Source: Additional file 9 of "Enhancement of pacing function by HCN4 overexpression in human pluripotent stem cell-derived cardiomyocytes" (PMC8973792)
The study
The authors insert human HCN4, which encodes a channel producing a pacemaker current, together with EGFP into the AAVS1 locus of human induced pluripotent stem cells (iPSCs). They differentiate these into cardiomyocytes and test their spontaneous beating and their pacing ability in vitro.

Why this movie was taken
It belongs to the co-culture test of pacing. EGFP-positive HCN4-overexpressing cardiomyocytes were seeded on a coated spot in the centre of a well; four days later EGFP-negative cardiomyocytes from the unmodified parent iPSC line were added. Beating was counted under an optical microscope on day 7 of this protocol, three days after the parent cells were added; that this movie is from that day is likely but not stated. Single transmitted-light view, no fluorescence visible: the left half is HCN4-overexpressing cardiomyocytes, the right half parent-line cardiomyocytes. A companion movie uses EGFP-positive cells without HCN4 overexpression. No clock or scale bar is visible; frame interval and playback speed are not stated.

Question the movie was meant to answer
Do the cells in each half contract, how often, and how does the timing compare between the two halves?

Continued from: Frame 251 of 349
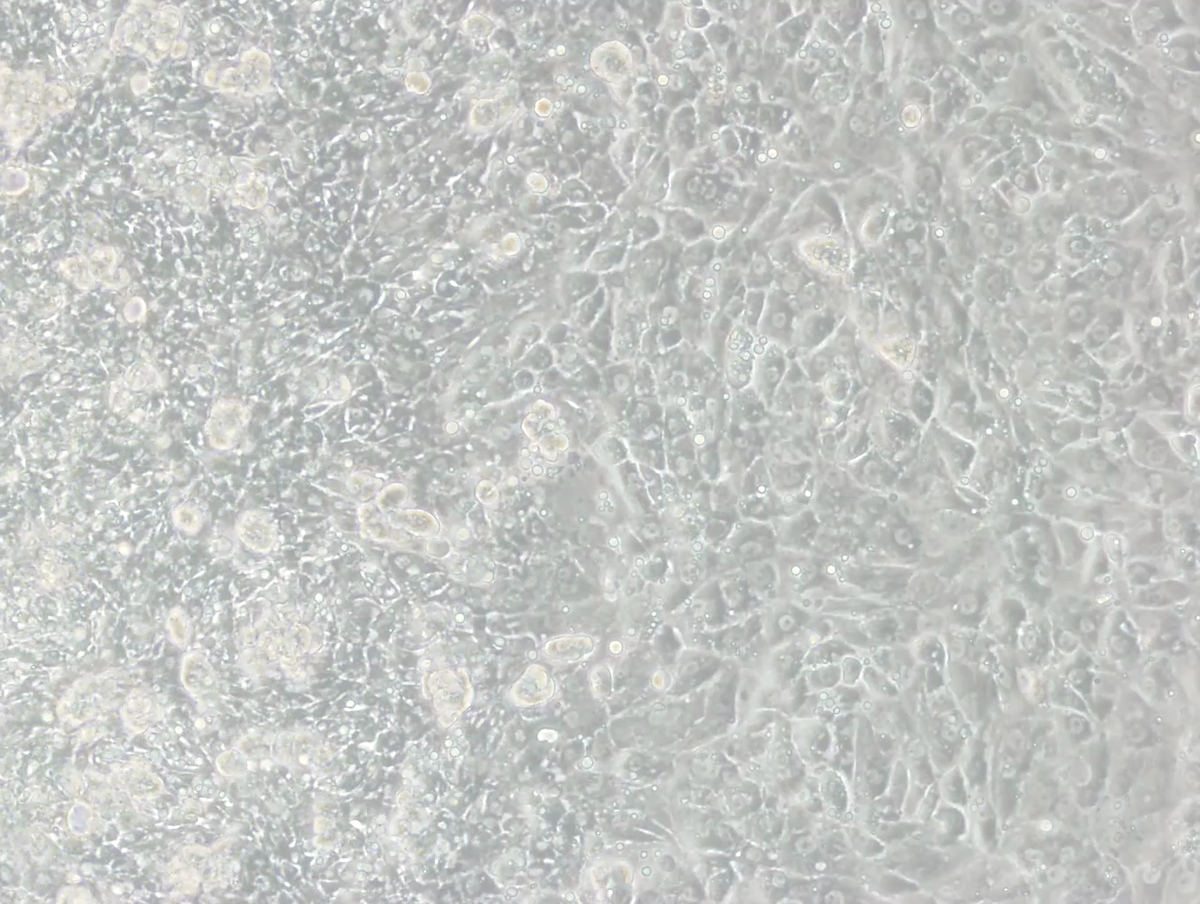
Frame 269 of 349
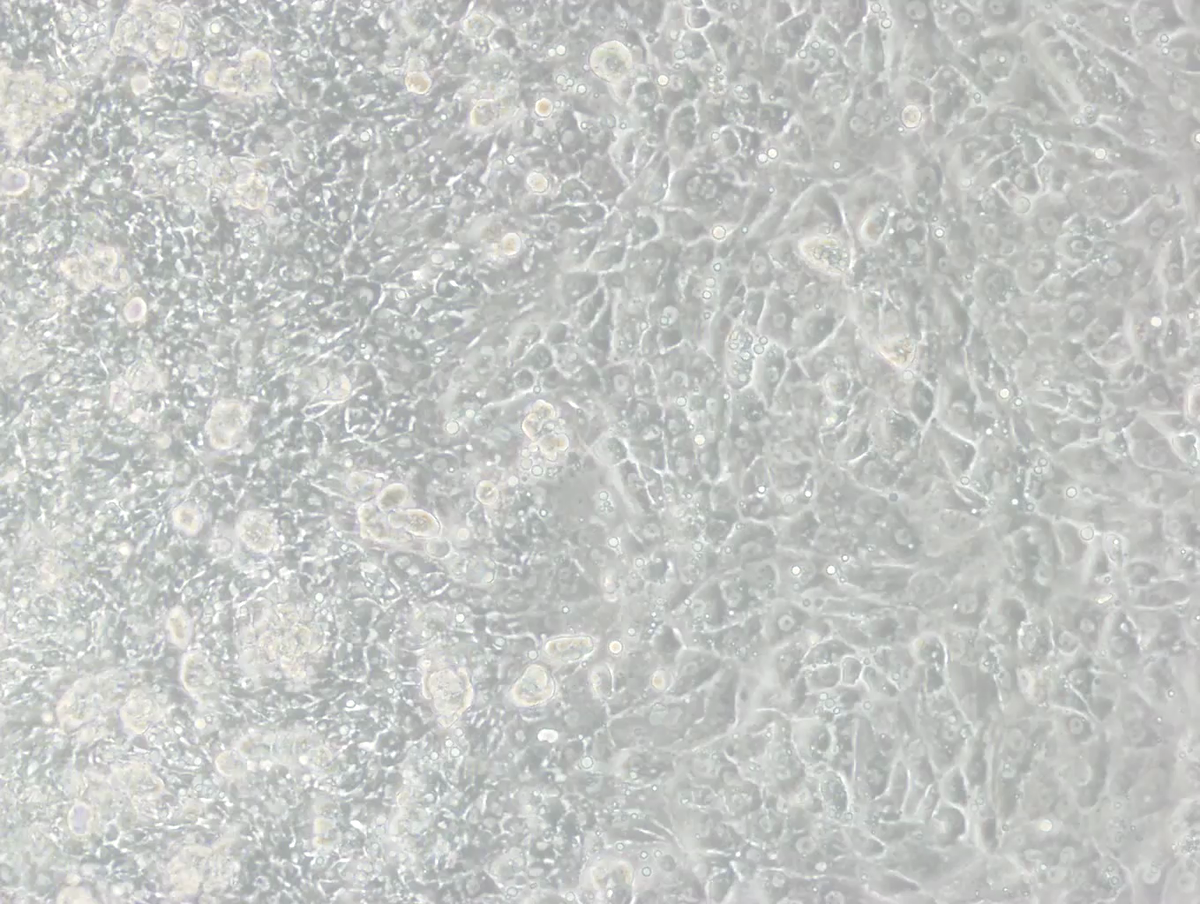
Both populations rest through this interval. The HCN4-overexpressing sheet and the parent cells lose the last trace of the seventh beat by frame 258 and then hold the resting layout to frame 269, with no movement in the border zone either. The shared softening of both halves at the end comes without displacement and is not contraction.

At a cycle of about 38 frames, a beat is due at about this point. Calcium has been cleared, the myofibrils are relaxed, and funny current through HCN4 is probably one of the currents moving the HCN4 cells toward threshold.

The parent cells again stay quiet throughout the pause. They have contracted with every HCN4 beat and never between, so their rate here equals that of the HCN4 cells.

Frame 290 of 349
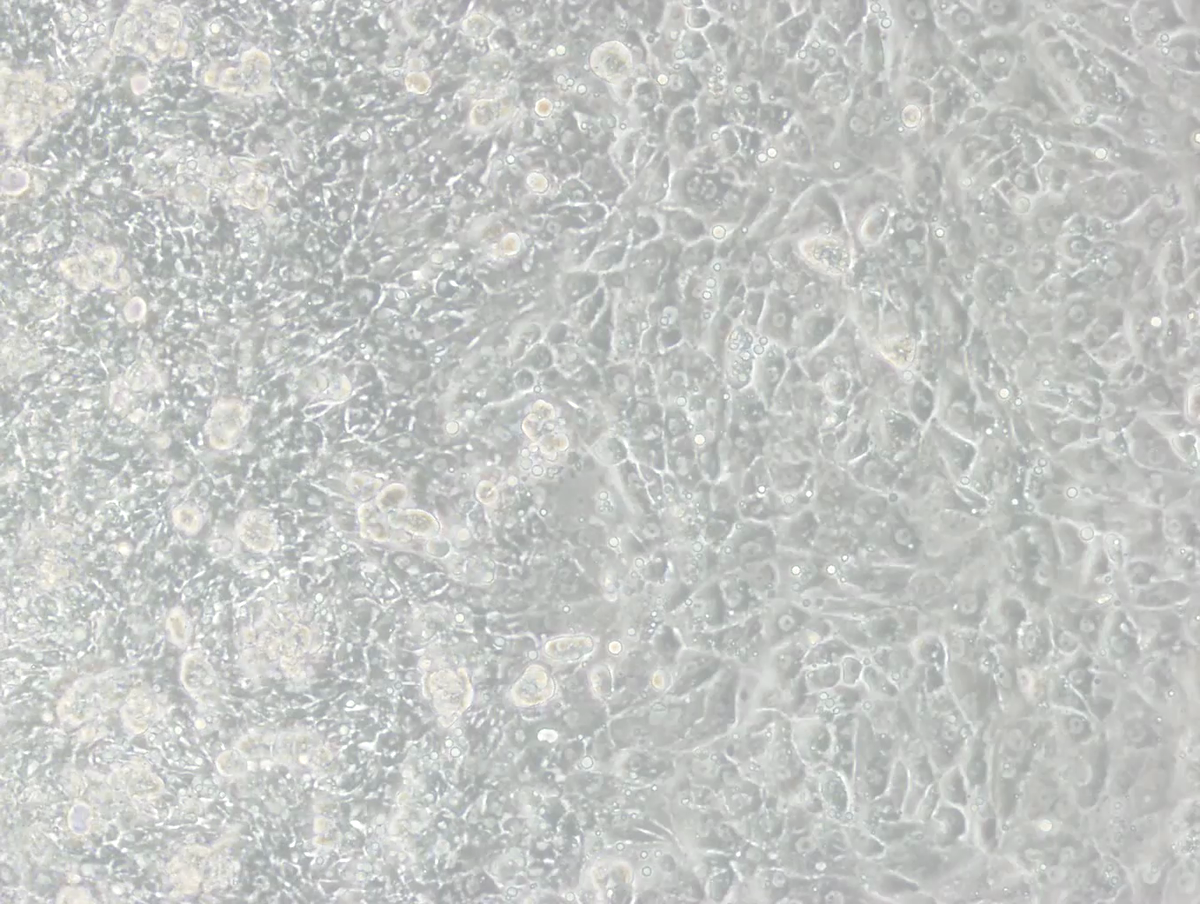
Both populations beat an eighth time. At frame 270 the HCN4-overexpressing sheet is drawn toward the border and the parent cells are shortened with it, the far ones slightly short of their peak. Both hold through frame 282. At frame 283 the HCN4 sheet swings away from the border, past its resting place, with the parent cells still somewhat under half shortened, and by frame 290 both have nearly recoiled.

The movement is as large as in the other well-caught beats. Differences in apparent strength between beats mostly reflect which moment each refreshed picture happens to show, so they give no reason to suppose that calcium release or recruitment varies.

The start comes 38 frames after frame 232, and the late swing 38 frames after frame 245. Such regularity fits pacemaker cells, with HCN4 current a likely but unproven contributor. The parent cells keep one contraction to each HCN4 contraction, which supports capture by a shared signal, though the movie alone cannot exclude that the parent cells or both groups together set the rate.

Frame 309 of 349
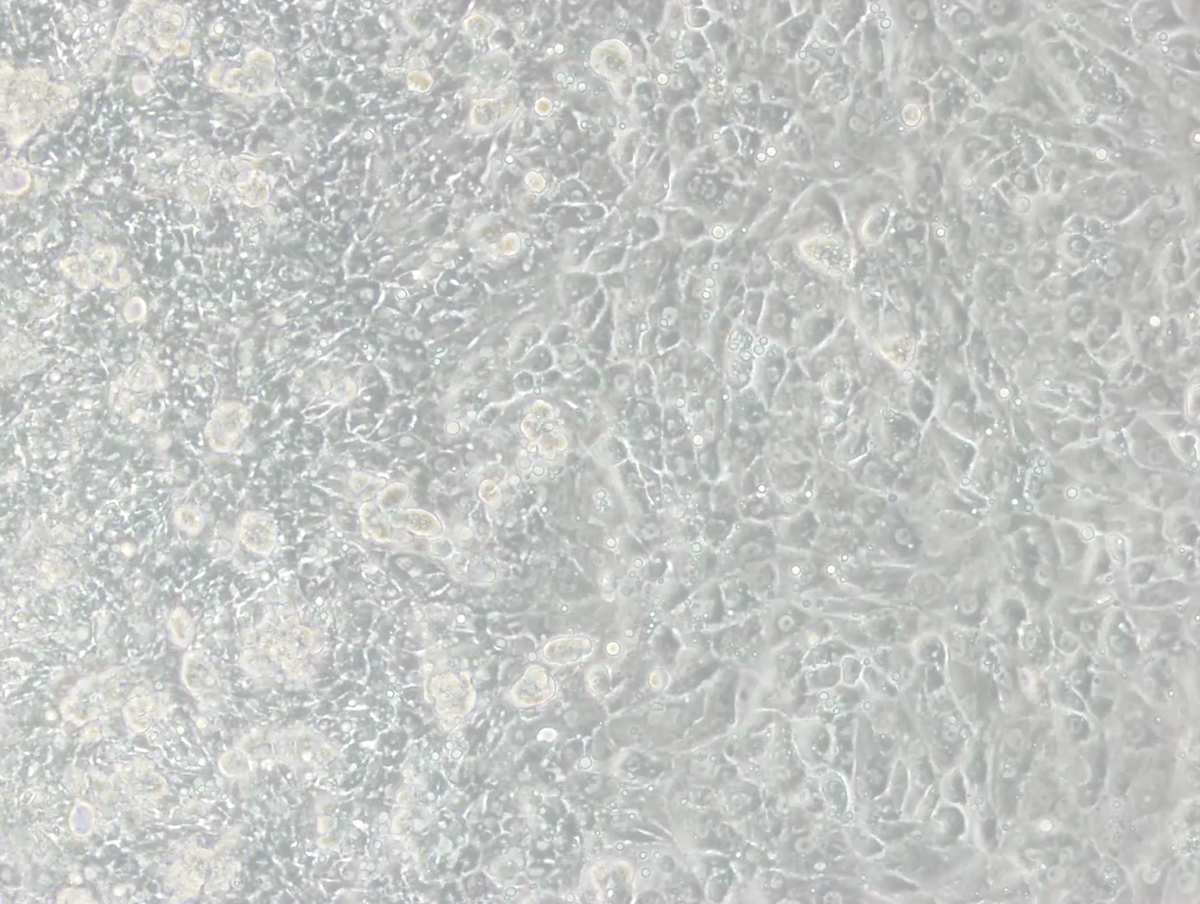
Both populations rest, then start a ninth beat at the end of the interval. The HCN4-overexpressing sheet and the parent cells have finished recoiling by frame 296 and stay in the resting layout to frame 308. At frame 309 the HCN4 sheet is abruptly drawn toward the border and the parent cells, near and far, are shortened with it.

The sudden change after a still pause fits a fresh action potential and calcium release rather than drift. It comes 39 frames after frame 270, on the rhythm kept throughout. Funny current through HCN4 probably helped end the pause in the HCN4 cells.

Here the far parent cells are already close to full shortening in the first picture of the beat, so this beat does not show their lag. That is expected if the lag is only a frame or two and the picture was taken later in the rise than at frames 117 or 155.

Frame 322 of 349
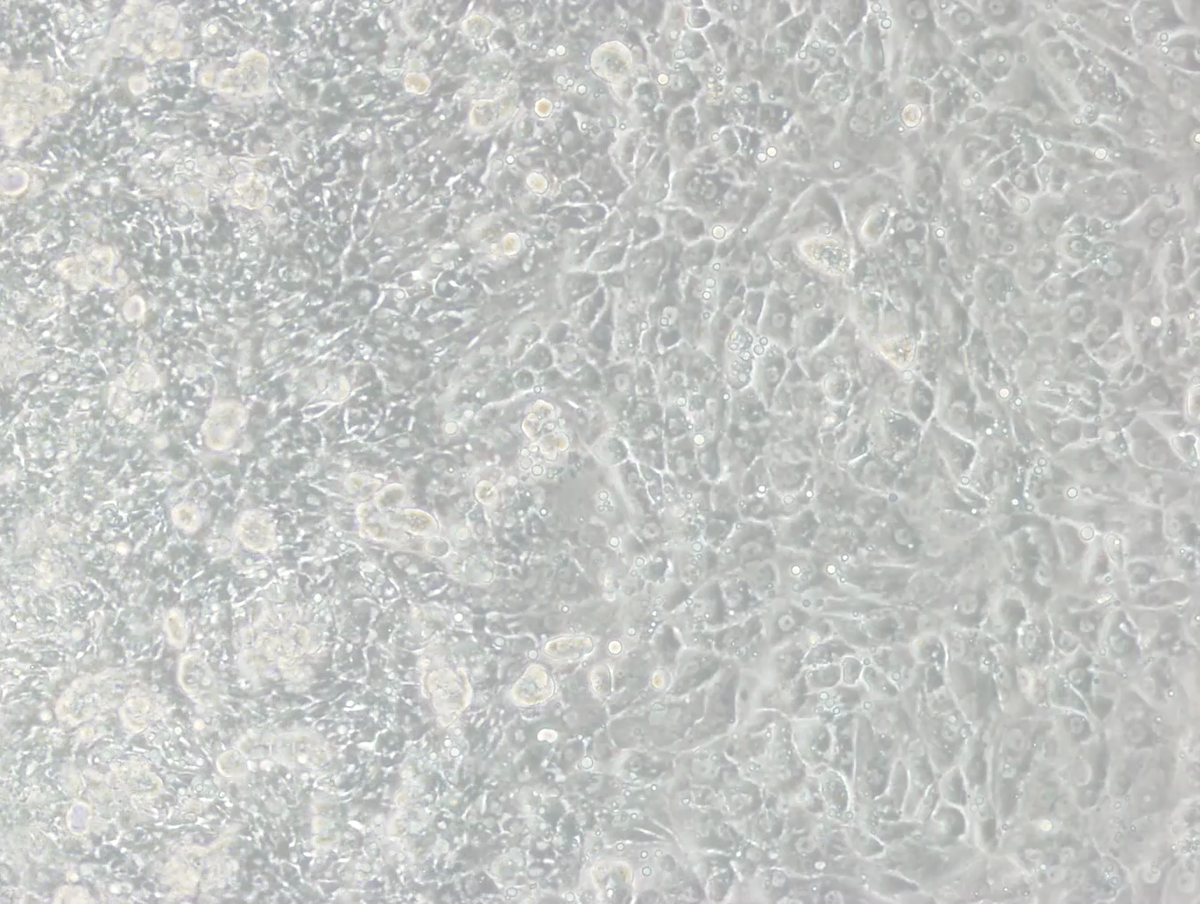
Both populations pass from held shortening into release. The HCN4-overexpressing sheet stays drawn toward the border and the parent cells stay shortened from frame 310 through 321, with HCN4 cells near the border beginning to ease by frame 315. At frame 322 the HCN4 sheet swings abruptly away from the border, past its resting place, while the parent cells have lost more than half of their shortening.

The swing looks like the start of a beat because it is sudden, but it comes about 13 frames after the real onset. It marks relaxation spreading unevenly: near-border HCN4 cells let go, and tissue deeper in the spot probably still pulls. Parent cells at the border, which had been drawn toward the HCN4 side, are back at their places by then.

The late swings have come every 38 frames or so since frame 21, so the rhythm is steady. HCN4 current plausibly helps set it, though the movie cannot separate this from native automaticity. The parent cells contract in every cycle, over their whole visible area and not only at the border.

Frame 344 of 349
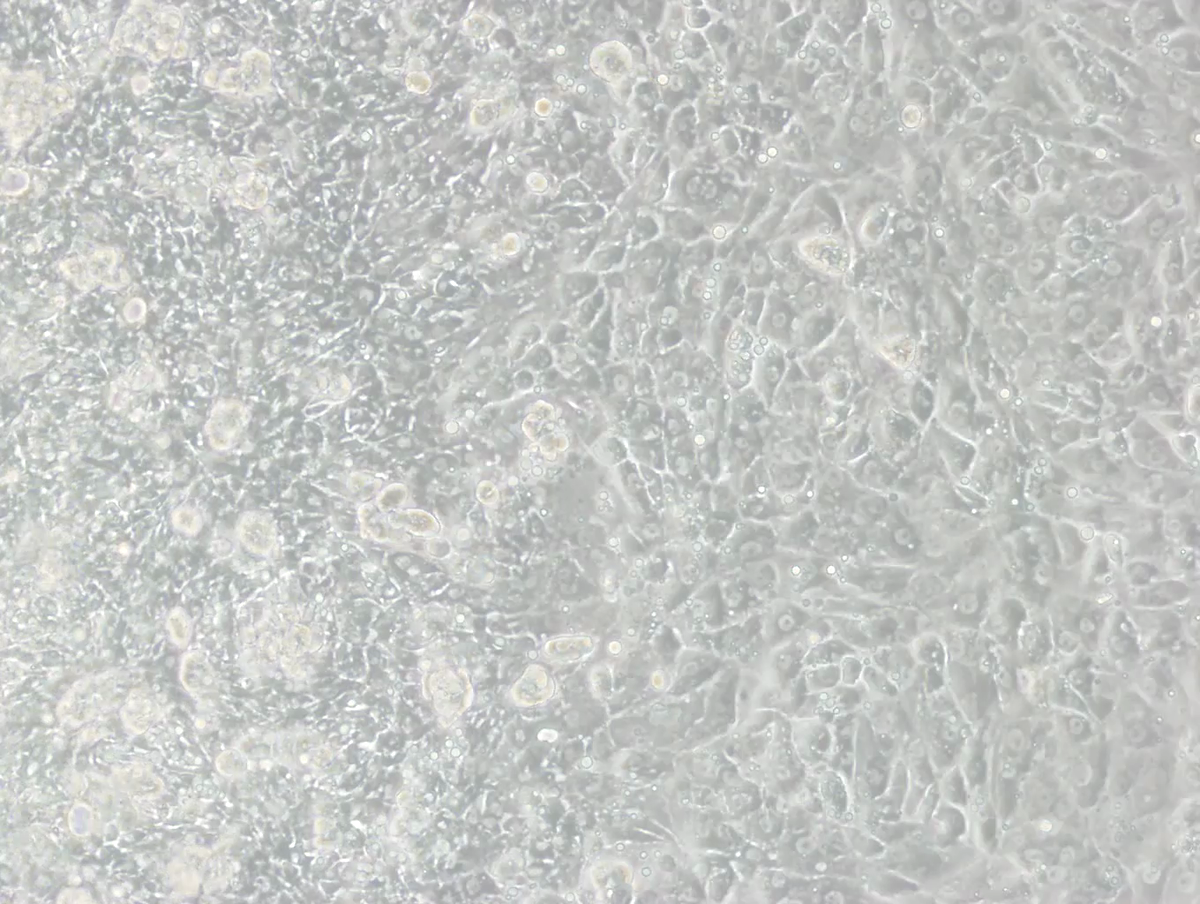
Both populations recoil from the ninth beat and return to rest. The HCN4-overexpressing sheet stays displaced away from the border through frame 327, is back by frame 328, and lies still from about frame 334. The parent cells lose their remaining shortening over the same frames, the far ones slightly later. Calcium is cleared, cross-bridges detach, and stretched neighbours and matrix restore both halves to the same layout as after each earlier beat.

Funny current through HCN4 is probably depolarising the HCN4 cells in this pause. From frame 341 cells at the border draw together very slightly while the far parent cells stay at rest, as they did at frame 40 just before the second beat. This may be the first sign of the next contraction, due at about frame 347, but it only just exceeds the resting scatter.

The cycle of about 38 frames would be roughly 48 beats per minute if the movie runs at 30 frames per second, which is a guess. The parent cells share that rate.

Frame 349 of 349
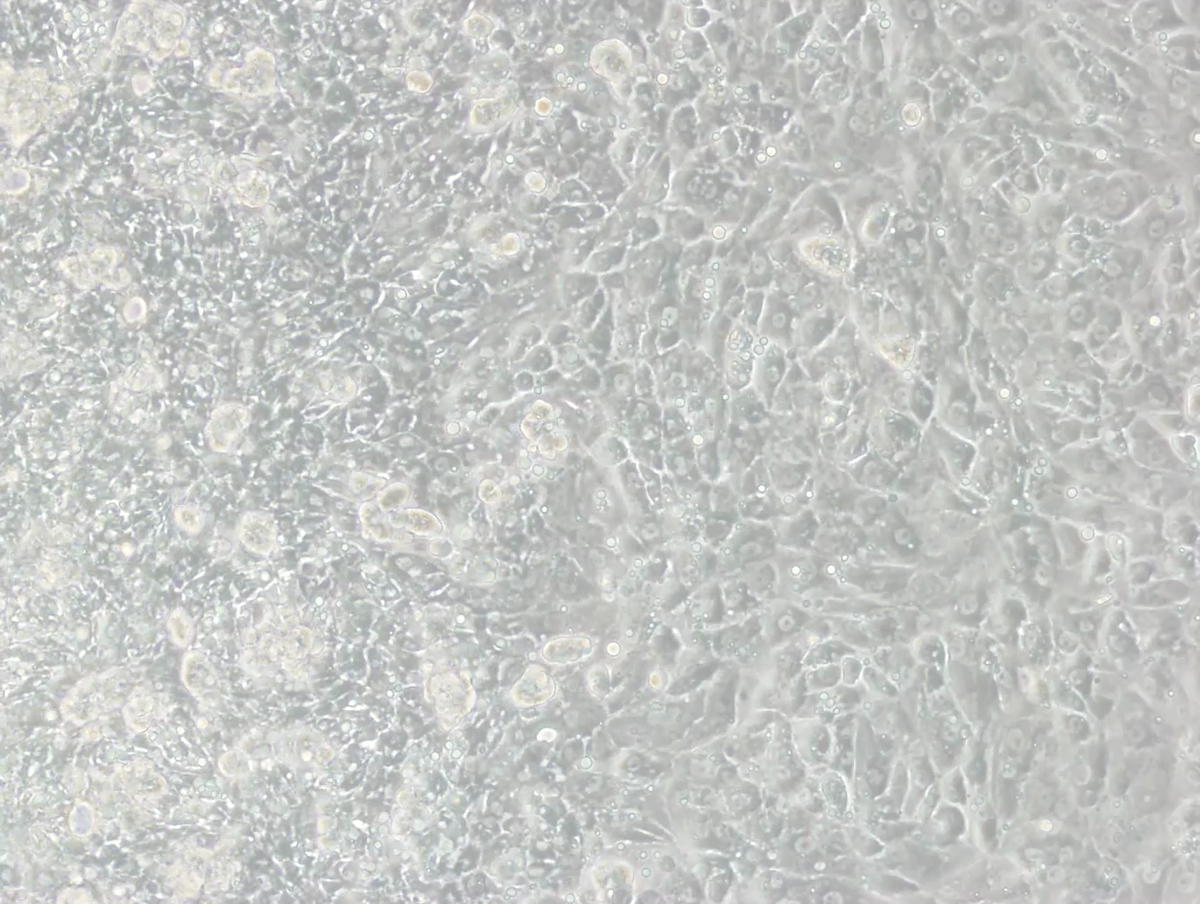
Both populations are contracting as the movie ends. At frame 347 the HCN4-overexpressing sheet is drawn toward the border, parent cells just across it are drawn the other way, and the far parent cells shorten around the same local centres as in earlier beats; they hold this to frame 349. This is the tenth contraction, 38 frames after the ninth began at frame 309. Its release falls after the recording.

The HCN4 cells have therefore beaten regularly throughout, once every 38 frames or so, and the parent cells have contracted in every one of those beats and never alone. Where a picture catches the rise early, the far parent cells trail the HCN4 side by roughly a frame or two.

That pattern is what pacing across a coupled border would produce. It remains short of proof, because shared timing does not by itself show which group leads, slower shortening could mimic the lag, and neither voltage nor HCN4 current is visible.

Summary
HCN4-overexpressing cardiomyocytes form a crowded sheet beside flatter parent-line cells, and both halves beat together throughout. In cardiomyocytes generally, HCN4 current helps bring the resting membrane to threshold; calcium then drives shortening, and its removal allows elastic recoil. This movie shows only the mechanical part.

Each beat has the same course. HCN4 cells draw toward the border for about 12 to 15 frames while parent cells just across it are drawn the opposite way and far parent cells shorten around local centres. The HCN4 sheet then swings away from the border for about six frames, past its resting place, as the parent cells relax. Both halves then rest for up to about 15 frames. Contractions appear at frames 2, 46, 85, 117, 155, 194, 232, 270, 309 and 347, with late swings near 21, 59, 97, 136, 168, 206, 245, 283 and 322. The movie ends in mid-contraction.

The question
Both halves contract. The HCN4 half beats about once every 38 frames, or about 48 per minute if the movie runs at 30 frames per second, which is a guess. The parent half has the same rate, one beat to each HCN4 beat and none in between. Far parent cells move on average about two fifths as far as the HCN4 cells, in a pattern that repeats closely from beat to beat and does not fade with distance, so they are probably shortening themselves rather than being tugged.

The halves are synchronous to within a few frames. Pictures refresh only every six or seven frames, but those that catch the rise (78, 117, 155, 194) show the far parent cells behind the HCN4 side, by roughly one or two frames overall. This fits spread of excitation into the parent sheet, although slower shortening would look similar.

In the companion movie without HCN4 overexpression both halves also beat together, but about once every 79 frames. If both play at the same speed, HCN4 co-cultures beat about twice as fast, parent cells included. That supports pacing at the faster HCN4 rate; one movie of each kind, and no recording of parent cells alone, keeps it short of proof. In earlier work, progenitor cells expressing HCN4 likewise sped up rat cardiomyocyte layers [PMC6337610].

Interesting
1. Far parent cells start slightly after the HCN4 side and near-border HCN4 cells relax first. Confidence in the order is moderate, in its electrical cause low. Fast voltage or calcium imaging across the border would show where each beat begins, and a gap-junction blocker whether it crosses there. Connexin 43 can be scarce in iPSC-cardiomyocytes [PMC9031673], so staining the border would be informative.

2. The HCN4 sheet overshoots its resting place at the end of each beat, and parent cells do not. The dense sheet without HCN4 in the companion movie does so too, so the swing probably comes from thickness and attachment, not from HCN4. Viewing the whole spot, or matching cell density, would test this.

3. Contractions repeat with nearly the same size and pattern; apparent weak beats come from when each picture was taken. Whether HCN4 current sets the rate is not tested here. Ivabradine on the co-culture should slow both halves together if it does, and separating the two groups would reveal the parent cells' own rhythm.

